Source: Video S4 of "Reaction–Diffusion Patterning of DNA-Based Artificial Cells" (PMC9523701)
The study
The authors build membraneless artificial cells, which are spherical condensates about 10-40 µm wide that self-assemble from cholesterol-tagged DNA junctions. No living cells are filmed. Each junction carries a single-stranded "base" strand, a binding site for "patterning" strands added to the surrounding solution.

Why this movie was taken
It is the zoomed-in view of the test with two patterning strands added together, in excess over the binding sites. p1 (16 nt) carries Alexa 594, shown red; p8 (40 nt) carries Alexa 488, shown green. They compete for overlapping sites on the base strand. Unbound strands in solution are too dilute to be seen, so colour reports strand held in a condensate. Single panel, confocal sections, red and green overlaid. The printed clock runs from 2 min 13 s to 46 min 22 s, about 40 s per frame; recording starts after a delay from strand addition. Scale bar 20 µm.

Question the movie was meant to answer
Where in the condensates is each strand found, and how does this change over time?

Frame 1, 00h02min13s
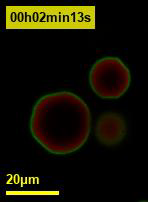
These condensates are membraneless artificial cells: porous networks of DNA junctions held together by their cholesterol tags, with every junction offering a base strand as a docking site. With no membrane to cross, p1 and p8 enter from solution by diffusing through the network and are held where they hybridise. Each strand should therefore advance as a reaction-diffusion front, filling the outer sites before moving deeper. The 16-nt p1 should diffuse faster, while the 40-nt p8 probably moves more slowly but pairs more stably, so it could displace p1 from overlapping sites. The experiment asks whether this race and competition sort the strands into concentric zones, and whether the zones last.

At 2 min 13 s, both strands have entered, but to different depths. p8 occupies only a thin shell, about 1 µm deep, at the surface. p1 shares that shell, within the limits of optical blur, and extends well beneath it, fading toward the centre. The core of the largest condensate, about 23 µm wide, holds almost no visible strand, so its sites are probably still largely free. In the 15-µm neighbour p1 has come closer to the centre, as expected for a shorter diffusion path. The blurred third condensate is probably cut near its cap, so its apparent filling is unreliable. Whether p8 is displacing p1 at the rim cannot be judged from one frame.

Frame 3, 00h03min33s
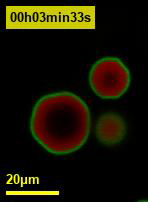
Both strands keep loading, but p1 is winning the race inward while p8 mainly builds up at the surface. In the 15-µm condensate, p1 now spans almost the whole interior, with only a dim centre left. In the largest one it reaches further in, but the core remains nearly empty, again fitting the longer diffusion path and greater number of sites to fill.

p1 also brightens in zones it had already reached, so those sites were not full at 2 min 13 s. Its front is therefore broad and graded, softer than the outer-sites-first filling I described, probably because p1 diffuses through the network about as fast as it is captured.

The p8 shell brightens clearly but thickens only slightly, so its strands are probably captured soon after entry. The rim has shifted from mixed signal toward p8, consistent with p8 displacing p1 there, though p8 binding to free sites could contribute. The condensates keep their size and shape.

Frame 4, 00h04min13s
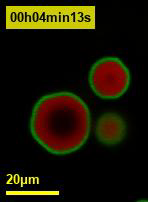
P1 has almost finished filling the 15-µm condensate, where only a faint dip remains at the centre. An even level of p1 suggests that its accessible sites are nearing occupancy, though brightness alone cannot prove saturation. In the largest condensate, p1 is still advancing: its nearly empty core shrinks from roughly 12 to 10 µm across, and p1 brightens in the zone outside it. p1 is therefore still crossing the p8-rich shell, so that shell does not seal the network.

p8 now brightens and thickens its shell inward by a few tenths of a micrometre. Along the shell's inner edge in the 15-µm condensate, p8 takes over a strip that p1 held 40 s earlier. This supports displacement over simple filling of free sites, probably by p8 pairing with exposed bases and then peeling p1 off by strand exchange. The blurred third condensate also shifts toward p8 around its p1 centre, as expected if a section near its cap passes obliquely through a thickening shell.

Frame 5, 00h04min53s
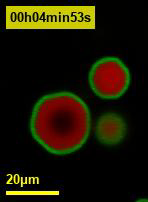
P1 has now reached the middle of the 15-µm condensate: the central dip is gone, and the centre is, if anything, slightly brighter than the zone next to the shell. The whole p1 interior also brightens, so my reading at 4 min 13 s that its sites were nearing full occupancy was premature. p1 was evenly spread before it finished loading. The new p1 may come from solution, but p1 strands displaced by p8 could also diffuse inward and rebind, which would help the centre overtake the edge. Colour alone cannot separate these sources.

In the largest condensate, p1 is still converging on the centre, shrinking the dim core to roughly 8 µm and deepening its signal around it. p8 again thickens its shell slightly in both condensates, taking over the outer edge of the p1 zone. This slow advance beside p1's fast filling fits p8 being limited by its own diffusion, capture and strand exchange.

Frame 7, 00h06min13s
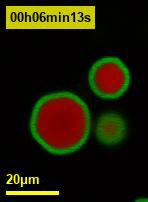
P1 has now completed its inward sweep in the largest condensate, turning the 8-µm dim core into a faint central dip within 80 s. The fill is fast partly because a sphere's core holds only a few percent of its sites, while p1 converges on it from all sides. The 15-µm condensate finished sooner, as expected if path length sets p1's filling time.

With p1 in place, p8's slower front becomes the main change. Its shell grows from about 1.9 to 2.2 µm in both condensates, and the p1 zone shrinks to match. Similar depths despite different sizes suggest that entry and exchange near the surface set p8's pace. Because p8 is advancing into p1-loaded network, strand displacement is now the likelier route.

In the 15-µm condensate, p1 stays level at the centre over these 80 s, as if the sites there are full. The centre therefore gives no sign that displaced p1 is still enriching it. Meanwhile this condensate's total p1 signal has begun to fall, so displaced p1 may be leaving for solution. The steady centre argues against much bleaching.

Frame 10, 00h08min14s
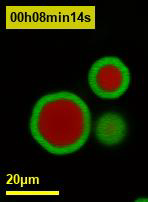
P8 is now steadily converting p1-loaded network, moving its front inward by about 0.7 µm in two minutes. Its shell deepens from about 2.2 to 3 µm in both condensates, while the p1 zone shrinks from about 11 to 9.7 µm across in the smaller one and from 19 to 17.7 µm in the larger. Taking these zones as spheres, p1 has lost roughly a third and a fifth of its territory.

The boundary stays fairly sharp as it travels, so p8 probably exchanges soon after meeting p1-bound sites. That shifts my emphasis away from slow exchange: p8's delivery through the shell may limit its pace more. The shell also brightens, so its outer sites were still gaining p8.

In the larger condensate, p1 smooths out its central dip, and its total signal now falls as its zone shrinks. Displaced p1 is therefore probably escaping outward into solution. That neither core brightens adds little, since a core whose sites are already full could not bind more. In the blurred condensate, p1's central signal has dropped to roughly 60% of its earlier peak as p8 strengthens, consistent with p8 advancing there too.

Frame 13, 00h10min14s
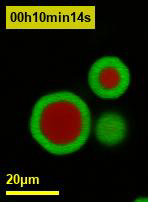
P8 keeps displacing p1 inward, and its front is quickening, more so in the smaller condensate. There the shell deepens from about 3 to 3.9 µm at roughly 0.45 µm per minute, shrinking p1's core from about 9.7 to 8 µm across. In the larger one it deepens from about 2.9 to 3.6 µm at 0.35 µm per minute, shrinking the core from about 17.7 to 16.3 µm. Treated as spheres, the cores lose about half and just over a fifth of their volume, because a converging front meets fewer sites per micrometre as it nears the centre. That geometry can outweigh p8's lengthening path through the shell, so front speed alone cannot separate diffusion from strand exchange as the limit.

Both p1 cores dim by several percent while shrinking, which further argues against displaced p1 concentrating inside; escape through the shell is likelier, though bleaching could contribute. The larger core remains faintly weaker at its centre, so the dip I called smoothed out may persist. In the blurred condensate, p8 strengthens and p1's central signal falls to about a third of its peak. The unchanged outlines suggest strands exchange without dismantling the network.

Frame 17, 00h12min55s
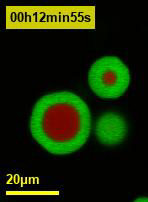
P8 keeps converting p1-loaded network, and the smaller condensate is pulling further ahead. There p8 deepens its shell from about 3.9 to 5.4 µm at a rising speed, about 0.54 µm per minute, and leaves a p1 core about 5 µm across, roughly a quarter of its former volume. In the larger condensate the front holds its earlier speed, about 0.34 µm per minute, moving from about 3.6 to 4.5 µm. Its p1 core shrinks to about 14.5 µm, losing about 30% of its volume.

A fixed exchange rate at the boundary would advance both fronts equally. The divergence therefore favours supply of p8 as a limit: the small core presents fewer sites per micrometre, so the same supply carries the front further. Whether diffusion through the shell or entry at the surface restricts that supply is still open, since the larger front does not slow although its path lengthens. My 6 min 13 s suggestion that exchange helps set the pace now looks weaker.

Neither core brightens as it contracts, so displaced p1 is still probably leaving outward. In the blurred condensate, p1 is faint, under a fifth of its peak.

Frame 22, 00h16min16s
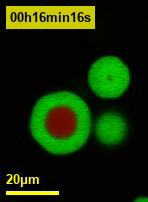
P8 has almost completed its takeover of the smaller condensate, while the larger one keeps two distinct zones. In the smaller, p8 closes in from all sides, reducing p1's core from about 5 µm across to a faint spot about 2 µm wide. That spot fades as it shrinks and shows mixed signal, probably because the exchange front, softened by optical blur, is now as wide as the core itself. Since p1 vanishes without piling up at the centre, displaced strands must largely be escaping through the p8-filled network, with bleaching probably a minor contributor.

In the larger condensate, p8 deepens its shell from about 4.5 to 5.6 µm, cutting p1's core to about 12 µm and its volume by roughly 40%. Its front still moves at about 0.35 µm per minute, as it has since about 8 min, although p8 now crosses a shell twice as deep. A front of p8 limited only by diffusion through that shell should have slowed by now, so surface entry or exchange probably shares control, or transport within the p8-filled shell is faster than expected. The lag behind the smaller condensate still shows that size sets how long the transient pattern lasts. The blurred condensate now shows essentially only p8.

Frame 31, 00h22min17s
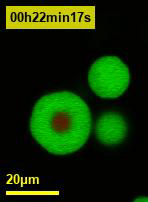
P8 has finished displacing p1 from the smaller condensate and is now closing on the core of the larger one. The smaller condensate lost its last p1 spot within 40 s of the previous frame and has since held p8 evenly, with no rebound of p1. The layered pattern was therefore a kinetic transient leading to p8 dominance, probably because the longer strand pairs more stably.

In the larger condensate, p8 shrinks p1's core from about 12 to 7 µm across, removing nearly 80% of its volume. The front quickens from about 0.35 to 0.47 µm per minute through the interval. That is expected when a converging front meets fewer sites, whether p8's entry or its diffusion limits supply. Diffusion alone, however, predicts a slowest point near half-radius, reached around 16 min, and the front showed no clear dip before then. A linear, even accelerating, front is known from other DNA condensates, where strand binding swells and loosens the invaded network [PMC12373509]; nothing here shows such loosening.

The remaining core dims and mixes with p8 signal, probably as the exchange front spreads across it, though out-of-focus p8 may contribute. Displaced p1 still does not accumulate visibly, and stable outlines show the network survives.

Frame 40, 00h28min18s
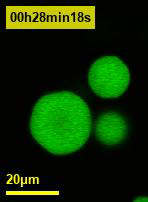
P8 has now all but finished displacing p1 from the larger condensate, about 11 min after the smaller one. It shrinks p1's core from about 7 µm across to 3 µm in under four minutes, its front speeding up from about 0.5 to nearly 0.9 µm per minute as the last shells of sites become ever smaller. The remnant then fades in place within about two and a half minutes, leaving a barely dimmer centre where the last sites are probably still exchanging. As in the smaller condensate, p1 never piles up as its territory closes, so displaced strands must largely be escaping outward.

Both sizes are reaching the same p8-filled state, so size sets how long the layers last rather than the outcome. Pure diffusion limitation predicts that time should scale with diameter squared, about 2.2-fold here. If the clock starts at strand addition, the observed ratio is nearer 1.7, so diffusion is unlikely to be the sole limit; surface entry or strand exchange probably contributes, though section depth makes true diameters uncertain. The condensates keep their outlines through almost complete strand replacement.

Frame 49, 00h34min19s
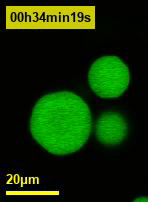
P8 finishes the exchange in the larger condensate, and the system then settles. The slightly dim centre left at 28 min 18 s fills in over roughly two minutes. A weak, broad dimness, about 7%, remains in the interior and could be light loss with depth rather than unfilled sites.

After that, p8 stays nearly even in both sharp condensates, and p1 does not visibly return. The smaller one has now held this state for about 17 min. Because both strands were added in excess, p1 should still be available in solution, so its failure to return points to p8 as the thermodynamically favoured partner. Its longer duplex probably leaves p1 little chance to displace it. A small residual p1 fraction could still hide beneath the strong p8 signal. The outlines hold steady, so the network persists with its new occupant.

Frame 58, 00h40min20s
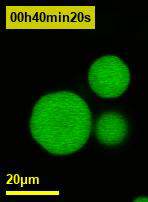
The pattern did not visibly change over these six minutes. p8 stays nearly even throughout both sharply focused condensates, and p1 does not detectably return. The faint interior dimness in the larger condensate neither fills in nor grows, which makes a still-advancing p8 front unlikely and fits light loss with depth better. p8's signal does sink by about 3% in both condensates alike, probably through slow bleaching; loss of p8 is less likely, since no p1 takes its place.

The smaller condensate has now held p8 for about 23 min and the larger for about 10, so the exchange has reached a lasting plateau. That plateau alone cannot show whether bound p8 is locked in place or swapping with p8 from solution, since like-for-like exchange would be invisible. A 40-nt duplex probably falls apart too rarely to matter here. The stronger evidence that p8 is the favoured partner remains its earlier displacement of p1 that was already bound. The constant outlines show that the cholesterol-held network tolerates full p8 loading.

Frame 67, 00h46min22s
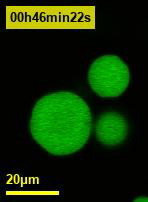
The pattern did not visibly change over these last six minutes: p8 stays nearly even in both sharply focused condensates, and p1 does not detectably return. p8's signal sinks by about another 3% in both, continuing the slow decline that bleaching probably explains. The larger condensate keeps its faint interior dimness unchanged, so nothing suggests that p8 is still advancing. The smaller condensate has now held p8 for about 29 min and the larger for roughly 16.

The plateau answers the movie's question. p1 fills the network first, p8 follows and displaces it from the surface inward, and the concentric zones last only while that exchange is under way. Speed probably favours the short strand early and duplex stability the long one later. Because p8 wins in both sizes, these layers are kinetic rather than equilibrium structures, and keeping them would require stopping the exchange partway.

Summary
The condensates are porous networks of cholesterol-tagged DNA junctions, and added strands diffuse in and dock on base strands. At 2 min 13 s, p8 holds only a shell about 1 µm deep, while p1 shares that shell and has already spread beneath it. p1, probably the faster diffuser, reaches the centre of the 15-µm condensate by about 5 min and nearly fills the 23-µm one by 6 min. p8 then advances inward, replacing bound p1 behind a fairly sharp boundary, probably by pairing with exposed bases and peeling p1 off. Its front never clearly slows: in the larger condensate it holds about 0.35 µm per minute from 8 to 18 min, then accelerates; in the smaller it accelerates throughout. At 12 min 55 s, p1's core is about 5 µm across in the smaller condensate and 14.5 µm in the larger. It disappears near 17 min and 28–30 min respectively. Total p1 signal falls from about 5–6 min without p1 concentrating at the centre, so displaced p1 probably escapes outward. p8 then stays nearly even until 46 min 22 s, its signal sinking slowly, probably by bleaching. The network remains intact throughout. The layers therefore reflect a race between fast arrival and, probably, more stable binding.

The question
P8 begins as a surface shell with p1 in it and beneath it (2 min 13 s). p1 then fills the interior (4 min 53 s to 6 min 13 s), and p8's shell thickens while p1's core shrinks (8 min 14 s to 22 min 17 s). p8 finally occupies both sharply focused condensates nearly evenly (34 min 19 s to 46 min 22 s). The movie answers where and when clearly for these two; the blurred third agrees, but its depth is uncertain. It answers the cause only partly: p8 taking over p1-filled regions supports displacement, but strand exchange and p1's exit are inferred. Events before 2 min 13 s are missing, and a small p1 remnant could go undetected.

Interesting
1. Pattern lifetime rises with size, but less than diameter squared: about 1.7-fold rather than 2.2-fold here. The study's wide-field two-strand movie agrees: across 75 of its brighter condensates, 9–20 µm wide, lifetime rises roughly as diameter to the power 1.2 (about 1.0–1.5). Surface entry or strand exchange may share control with diffusion. Confidence is moderate, because section depths and the start time are uncertain. Test equatorial sections from z-stacks, and vary p8's concentration and toehold length.

2. p1 may delay p8's loading near the surface more than its overall advance. In a companion movie that appears to show p8 alone, the front is just as sharp and fills a 29-µm condensate in about 37 min, close to what this movie's size trend predicts. Yet its shell is already about 90% of its final brightness at 2 min 45 s, whereas here the shell is still below a third at 2 min 13 s and loads over about 6 min more. Slow exchange at p1-held sites could explain that; different strand concentrations could too. Confidence is low to moderate. Test p8 at one concentration with and without preloaded p1.

3. p1's core dims as it shrinks, while p8 signal there is still weak. Bound p1 may dissociate ahead of the front, blur may mix in the shell, or the dye may bleach. The smaller core holds steady from about 5 to 8 min, which argues against strong bleaching. The dimming is clear; its cause is not. Test p1-only controls at different laser exposures.

4. After about 10 min the larger condensate widens by roughly 1.5%, while the smaller changes by less than 1%. In the apparent p8-only movie the condensate widens by about 4% over nearly two hours. Added charge and stiff duplex may swell the network, as strand binding does strongly in another DNA condensate [PMC12373509]. Confidence is low here, because a shift in focus can also change a section's width. Label the junctions independently and track size with and without p8.

